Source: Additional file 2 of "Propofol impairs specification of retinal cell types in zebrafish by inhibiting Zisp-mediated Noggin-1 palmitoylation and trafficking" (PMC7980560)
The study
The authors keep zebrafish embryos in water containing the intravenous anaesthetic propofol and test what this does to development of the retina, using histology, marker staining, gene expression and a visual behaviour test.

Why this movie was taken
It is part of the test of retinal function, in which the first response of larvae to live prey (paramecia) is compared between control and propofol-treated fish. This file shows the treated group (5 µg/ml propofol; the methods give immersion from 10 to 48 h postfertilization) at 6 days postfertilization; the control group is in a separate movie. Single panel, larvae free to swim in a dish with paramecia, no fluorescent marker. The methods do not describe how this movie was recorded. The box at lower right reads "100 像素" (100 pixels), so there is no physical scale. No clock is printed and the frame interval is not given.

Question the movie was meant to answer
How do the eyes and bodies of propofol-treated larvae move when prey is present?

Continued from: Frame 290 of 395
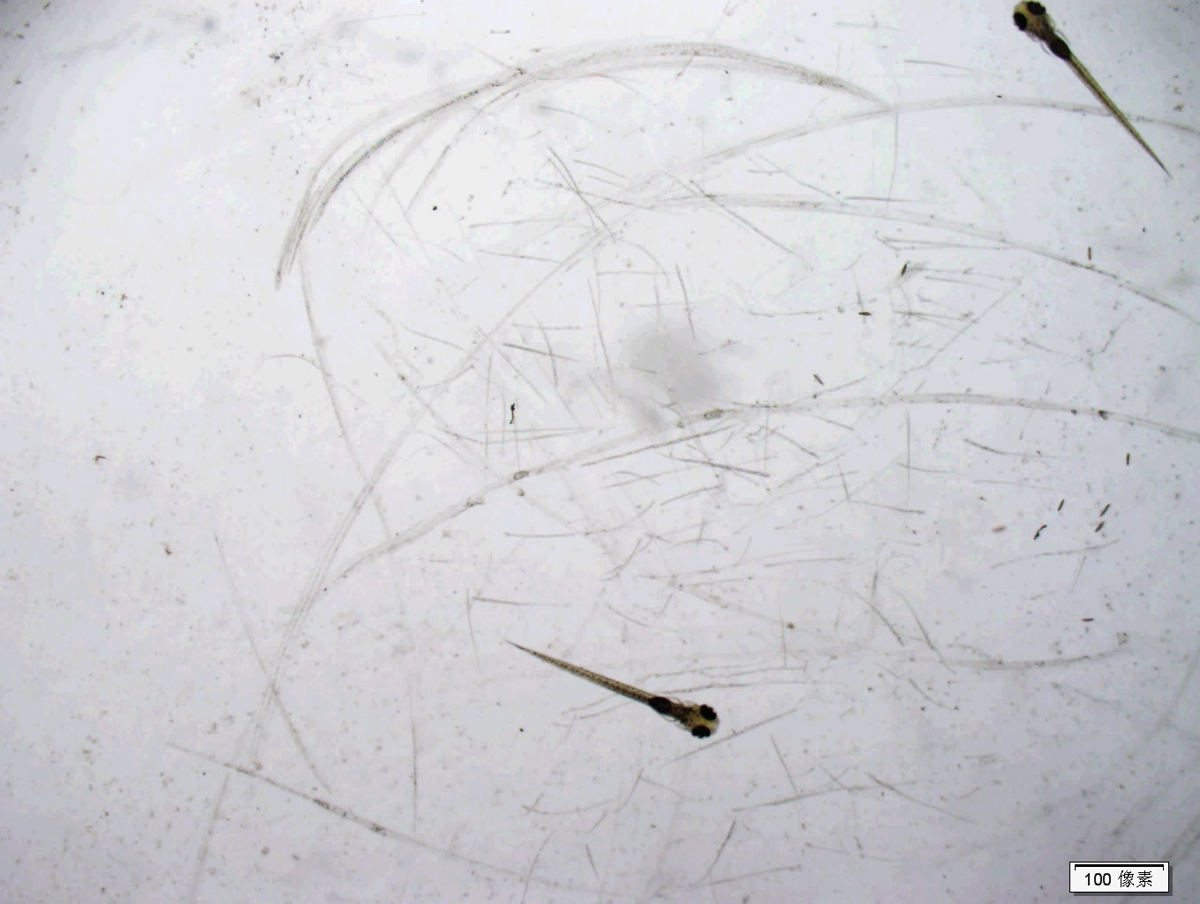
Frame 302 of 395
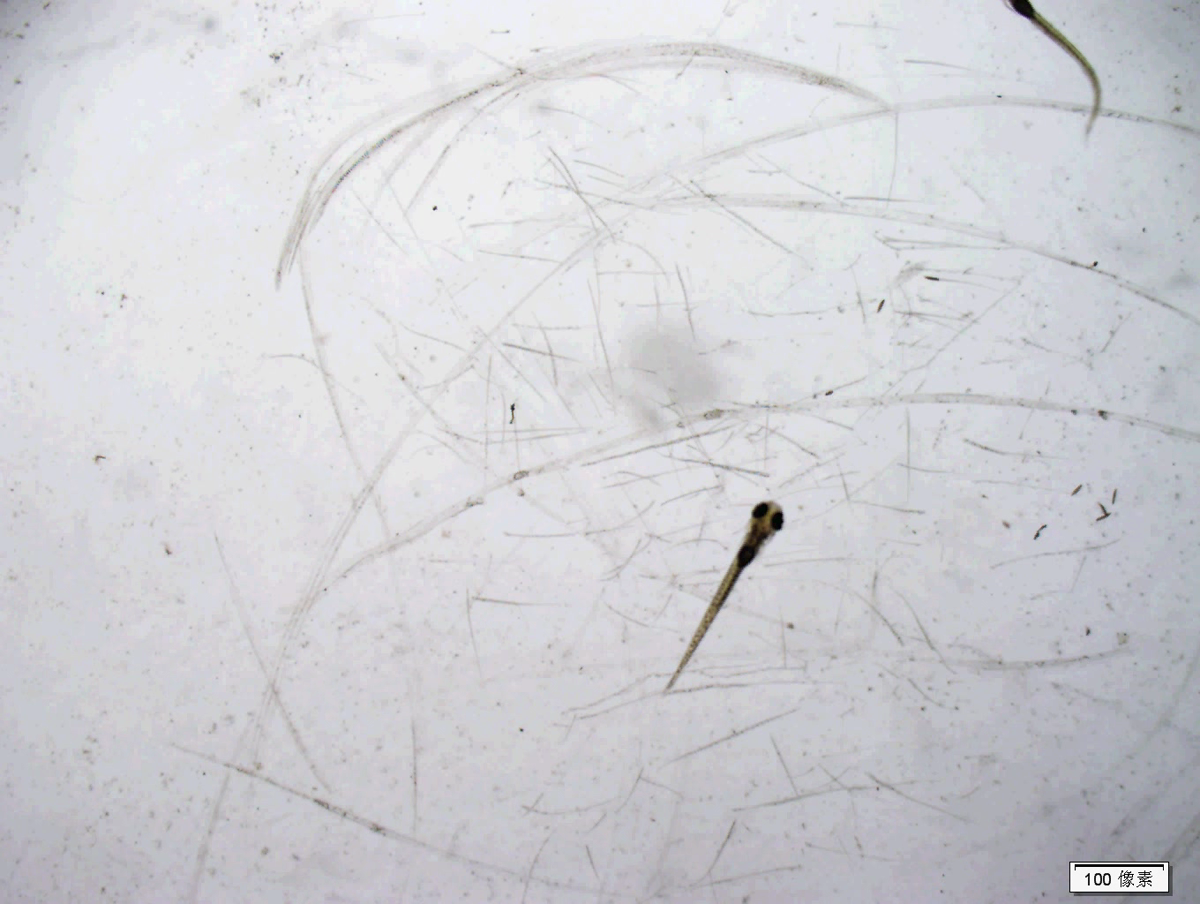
The second larva swims nearly into line with a paramecium, but its eyes do not converge, so this is at most a weak candidate for a prey approach. It first turns about 75 degrees left and advances half a body length, leaving a slight bend that straightens as it coasts to a near stop. A paramecium that was well off to its left now lies within about 10 degrees of straight ahead. The larva then swims a third of a body length toward it, almost aligned, leaving it just over half a body length away.

This could be vision guiding hindbrain steering, but the turn began from over one and a half body lengths away. Normal larvae detect small prey out to about 3 mm [PMC7383236], less than one length of a larva this age. Total inward tilt of the eyes stays at 28 to 34 degrees through both bouts, whereas normal hunts open with a convergent saccade and keep the eyes converged [PMC7618497]. No strike follows, so chance alignment is more likely.

The first larva finishes its glide, then curls its tail tip left as it starts another bout, its head out of view. Both late movements appear together, so a shared trigger cannot be excluded.

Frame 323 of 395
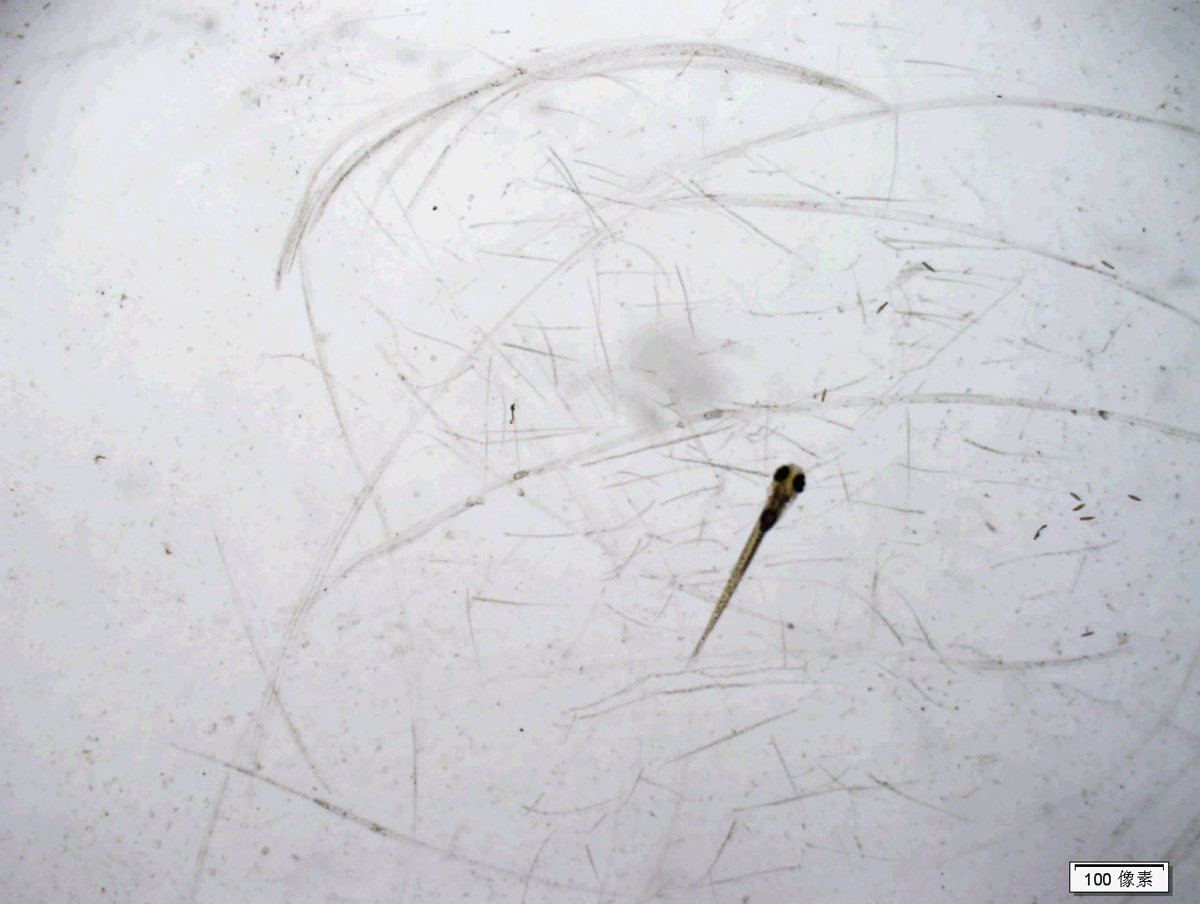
The second larva makes no new bout. It coasts with a straight trunk and nearly fixed heading, covering about a fifth of a body length, mostly early, as drag slows it almost to a stop. The glide brings the paramecium ahead to about a third of a body length from the snout, still almost in line with the body. That paramecium mostly turns on the spot, so the fish's own motion closes the gap.

At this range normal larvae often attack prey, yet this fish makes no tail beat, correcting turn or strike. Its eyes are, if anything, slightly more diverged than before, at about 22 to 30 degrees of total inward tilt, so it is not in the converged, binocular state of a hunt even with prey in front of it. Passive gliding explains the shrinking distance. Poor visual drive, low motivation and a slow-moving, weak stimulus all remain possible reasons for the lack of response.

The first larva's tail curl straightens quickly as its bout carries it forward, then the tail slides out more slowly until the fish is gone from view, leaving the paramecium cluster behind.

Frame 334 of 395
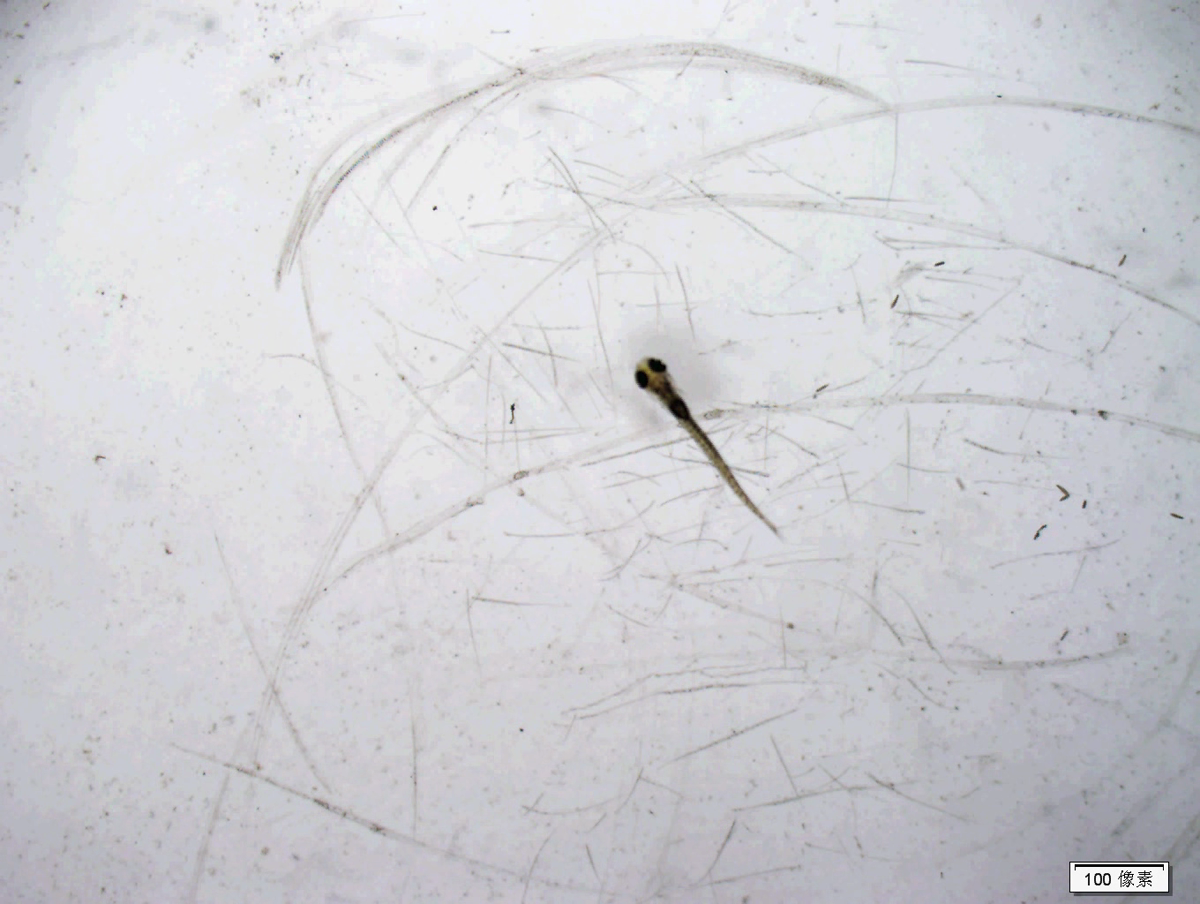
The second larva turns away from the paramecium it had drifted up to, so the alignment at frame 302 now looks like chance rather than a hunt. Its next bout swings it roughly 65 degrees left and carries the head almost half a body length. Its tail is briefly in an S, with the tip curving opposite to the middle, as expected when a wave of alternating trunk muscle contraction drives the swim. The paramecium barely leaves its place and ends well behind the fish on its right, unstruck.

The tail then straightens and the larva coasts to a near stop. Total inward tilt of the eyes rises to about 40 degrees with the turn and falls back to about 30 later. Similar small rises went with this fish's earlier left turns, including those with no prey near, so they are probably turn-linked gaze shifts. A later step takes it about a fifth of a body length forward on almost the same heading, with no prey visible ahead, so routine exploration is probable.

Normal larvae also abandon hunts, but the eyes never converged on this prey, so an aborted pursuit fits poorly. Weak vision and low motivation remain open.

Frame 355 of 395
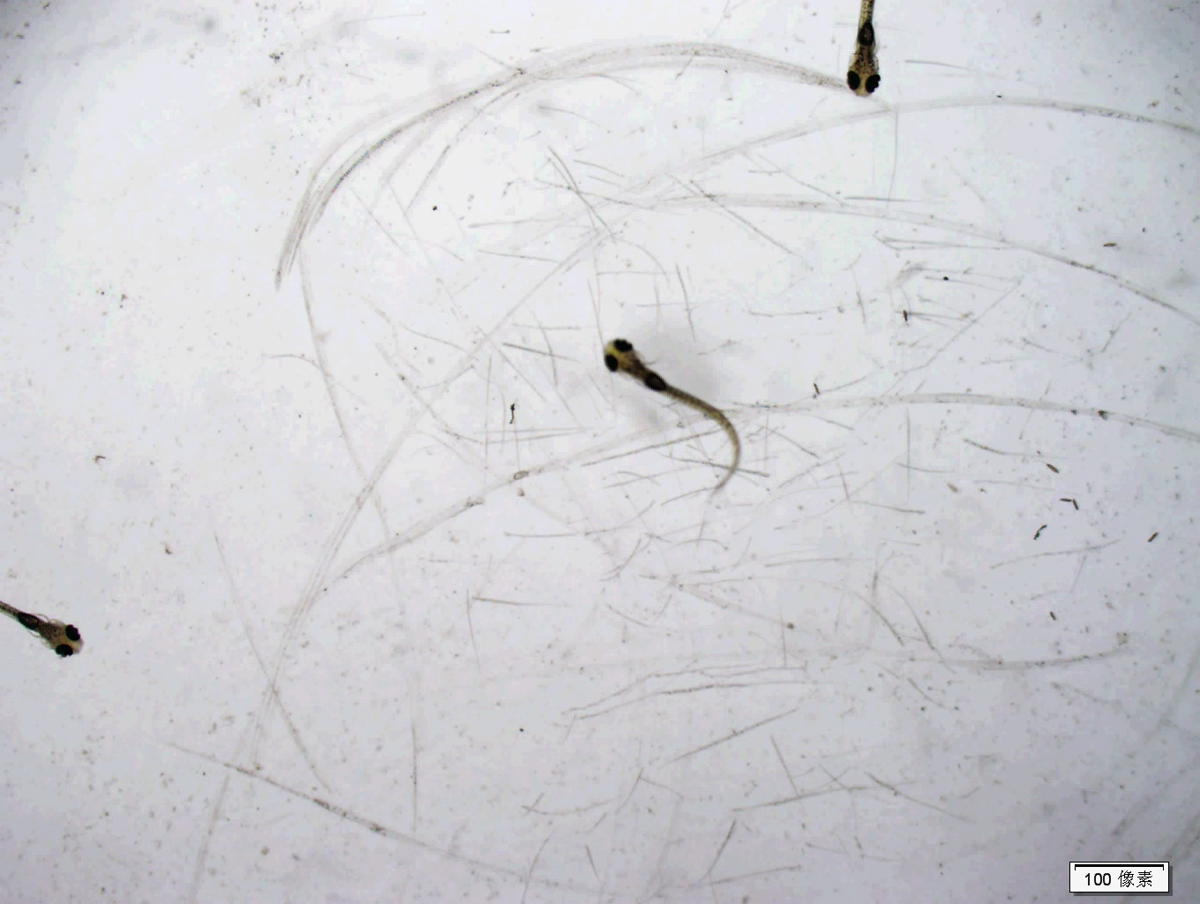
At least three treated larvae are now in view, and each can swim, so propulsion is retained across this small sample, while none shows a hunt. The second larva first finishes its glide, covering about a tenth of a body length before nearly stopping with a straight trunk. It then bends the middle and rear of its tail strongly to the left as its head swings 10 to 20 degrees the same way, probably as left trunk muscle contracts under hindbrain and spinal drive. No paramecium lies close ahead or on that side, so a routine turn is most likely.

Two larvae enter headfirst from different edges, and either could be the first larva returning. One pauses at the edge, advances, then slows. Two paramecia lie about a body length ahead and to its left, but the fish makes no visible turn toward them. The other appears quickly at the far edge, then advances more slowly with no prey nearby. Total inward tilt of the eyes is about 40 degrees in both newcomers, somewhat above the others' usual 25 to 35 but steady and below the control larva's hunting range, so neither has clearly begun a hunt. Weak vision and low motivation remain inseparable.

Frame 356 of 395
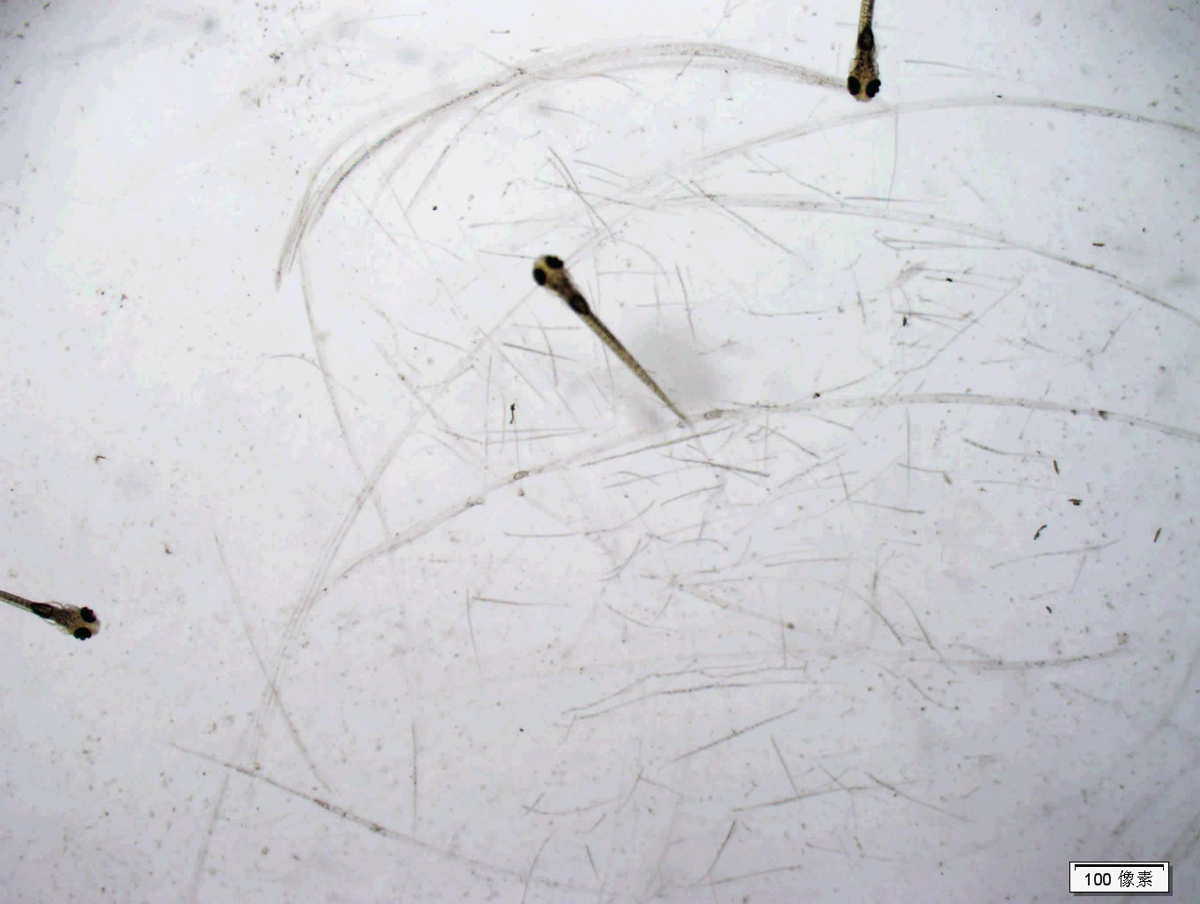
The second larva turns its left tail bend into thrust. It shoots forward about half a body length and comes out straight, while most paramecia shift by less than their own length, so the bout is fast relative to prey swimming. One-sided trunk contraction has probably given way to contraction on the other side: the heading swings back about 10 degrees to the right, although any counterbend falls between the frames. This undoes much of the small left swing, so what I called a routine turn at frame 355 now looks more like a mainly forward swim. The visible paramecia lie behind it or off to its right, with none close ahead, and its eyes are unconverged at about 30 degrees of total inward tilt, so routine exploration is most likely.

The larva at the left edge advances about a tenth of a body length and turns roughly 10 degrees left with no prey nearby, while the third only drifts, its eyes unchanged at about 40 degrees.

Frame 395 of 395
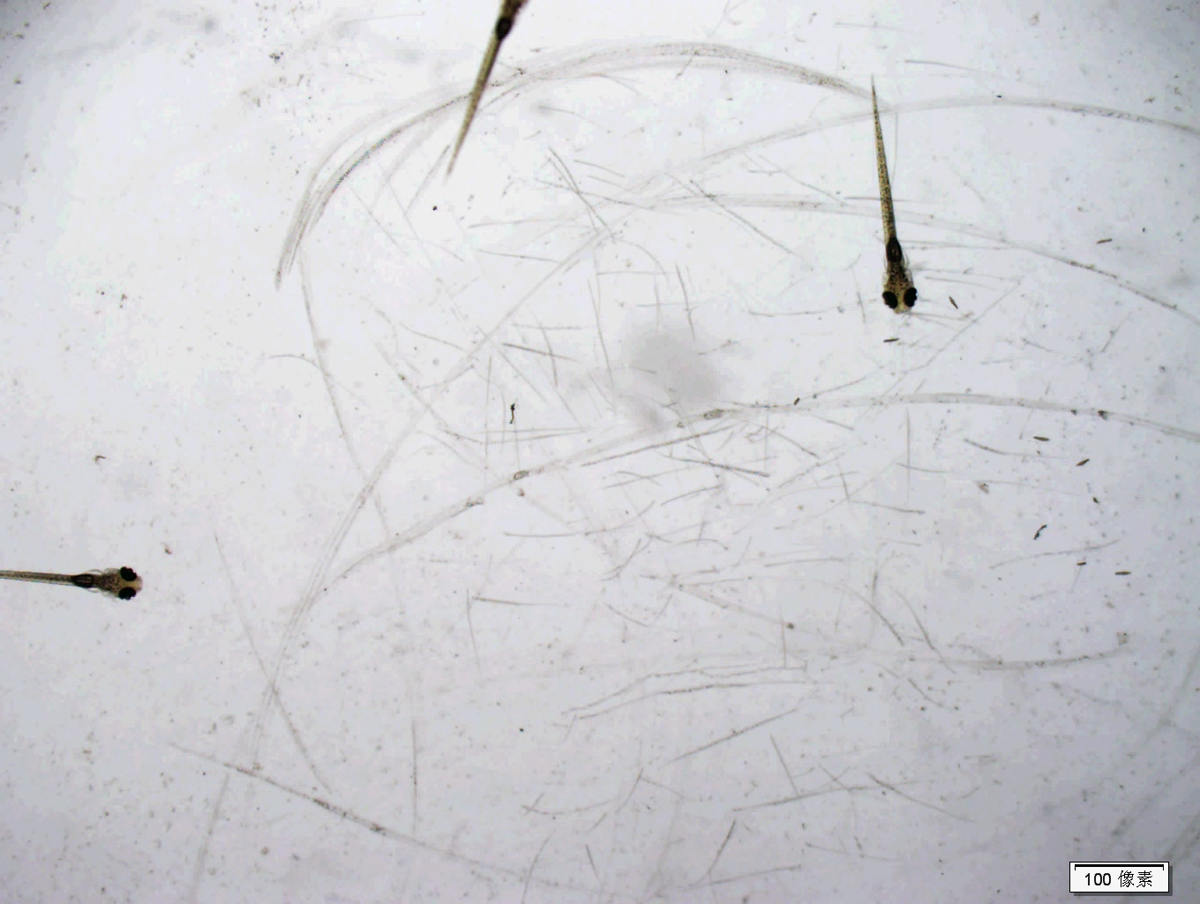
The third larva converges its eyes and hunts, the clearest visual response in the movie. With two paramecia about a body length ahead and 20 to 35 degrees to its left, its eyes rotate nasally as its first bout begins: total inward tilt jumps from about 42 to 56-64 degrees. The bout carries it over half a body length forward and about 25 degrees left, between the two prey. It then holds nearly still with the eyes still converged at about 50 degrees. One paramecium lies about 25 degrees to its right, and the rear of its tail hooks strongly to the right while the head turns only about 10 degrees that way, a J-turn of the kind normal larvae use to aim at prey [PMC4281881]. It straightens and advances a quarter of a body length, ending with that paramecium just off its snout.

Convergence at bout onset, its maintenance and the J-turn together make chance unlikely, so the path from retina through tectum and pretectum to brainstem and spinal cord works in this treated fish. Inward tilt slips back to about 42 degrees at the end, which could mean the hunt is being given up, as normal larvae often do [PMC6557330]; the movie ends before any strike.

The second larva makes two main bouts, the later turning it about 55 degrees right and out of view, with unconverged eyes, so it is probably exploring. The left-edge fish only drifts and turns slightly left, its eyes steady near 42 degrees.

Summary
In zebrafish larvae, cones detect small moving prey. Retinal ganglion cells pass that signal to the tectum and pretectum, and brainstem and spinal circuits then converge the eyes, bend the tail and drive a strike. With no clock, times are frame numbers. The first larva mostly keeps still beside paramecia (1–209), apart from a small right turn by 132 in which both eyes shift right together. It swims by 221, again with a conjugate gaze shift, then leaves the prey in vigorous bouts (242–323). The second larva, in view by 101, alternates bouts and glides, with forward swims (155), a deep C-bend (175) and exploratory turns. It drifts up to one paramecium with unconverged eyes (302–323), then turns away (334). After 356, a third larva converges its eyes as it swims toward two paramecia, holds them converged, makes a J-turn and ends with one paramecium just off its snout (395). The motor circuits of these treated fish can therefore bend, steer and propel, and in one of them retinal signals clearly reach the hunting circuit. Why the other fish did not respond stays open: weak vision, low hunting drive and poorly placed prey all fit.

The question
The movie largely answers this. The eyes: the first two larvae keep their eyes unconverged, with a total inward tilt of about 20 to 40 degrees (reaching about 44 only around the second larva's left turns), even with prey within a third of a body length (1–355). Their eyes move mainly in gaze shifts that go with turns (132, 221). The third larva goes from about 42 to about 60 degrees at the start of its approach and stays near 50 until its J-turn (356–395). In the companion control movie, one larva goes from about 32 to 59, peaks near 75 and later returns to about 30. The bodies: treated larvae hold still, glide and make discrete turns and forward swims, mostly without following prey. No capture appears. The treated fish's convergence looks lower and briefer than the control's, but with one hunt in each movie, no time scale and few fish, this cannot show that propofol weakened prey responses, or that any weakening begins in the retina.

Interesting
1. One treated larva hunts: its eyes converge as the first bout begins and a J-turn follows (356–395). I am fairly confident that some visual guidance survives treatment. Its peak convergence is below the control's, and the eyes relax close to prey without a strike, which could mean weaker drive, an ordinary abandoned hunt or individual variation. High-speed filming of eye angle and tail curvature in many fish of both groups, with virtual prey, would test it.

2. A loose group of paramecia persists after the first larva leaves (302, 395), though it thins, so they were probably held there by food, debris or local conditions, rather than by the fish. I am confident of the grouping, but not its cause. It could make ignored prey look like a visual deficit when the fish merely rests nearby. Filming paramecia without fish, and presenting prey at controlled positions, would test this.

3. Two larvae make large bends resembling escapes or reorientations (175, 243), without a clear trigger. Spontaneous turning, touch or heightened startle is possible; confidence is low. Bend latency and speed, compared with controls during touch and vibration tests with Mauthner-cell calcium imaging, could separate these.

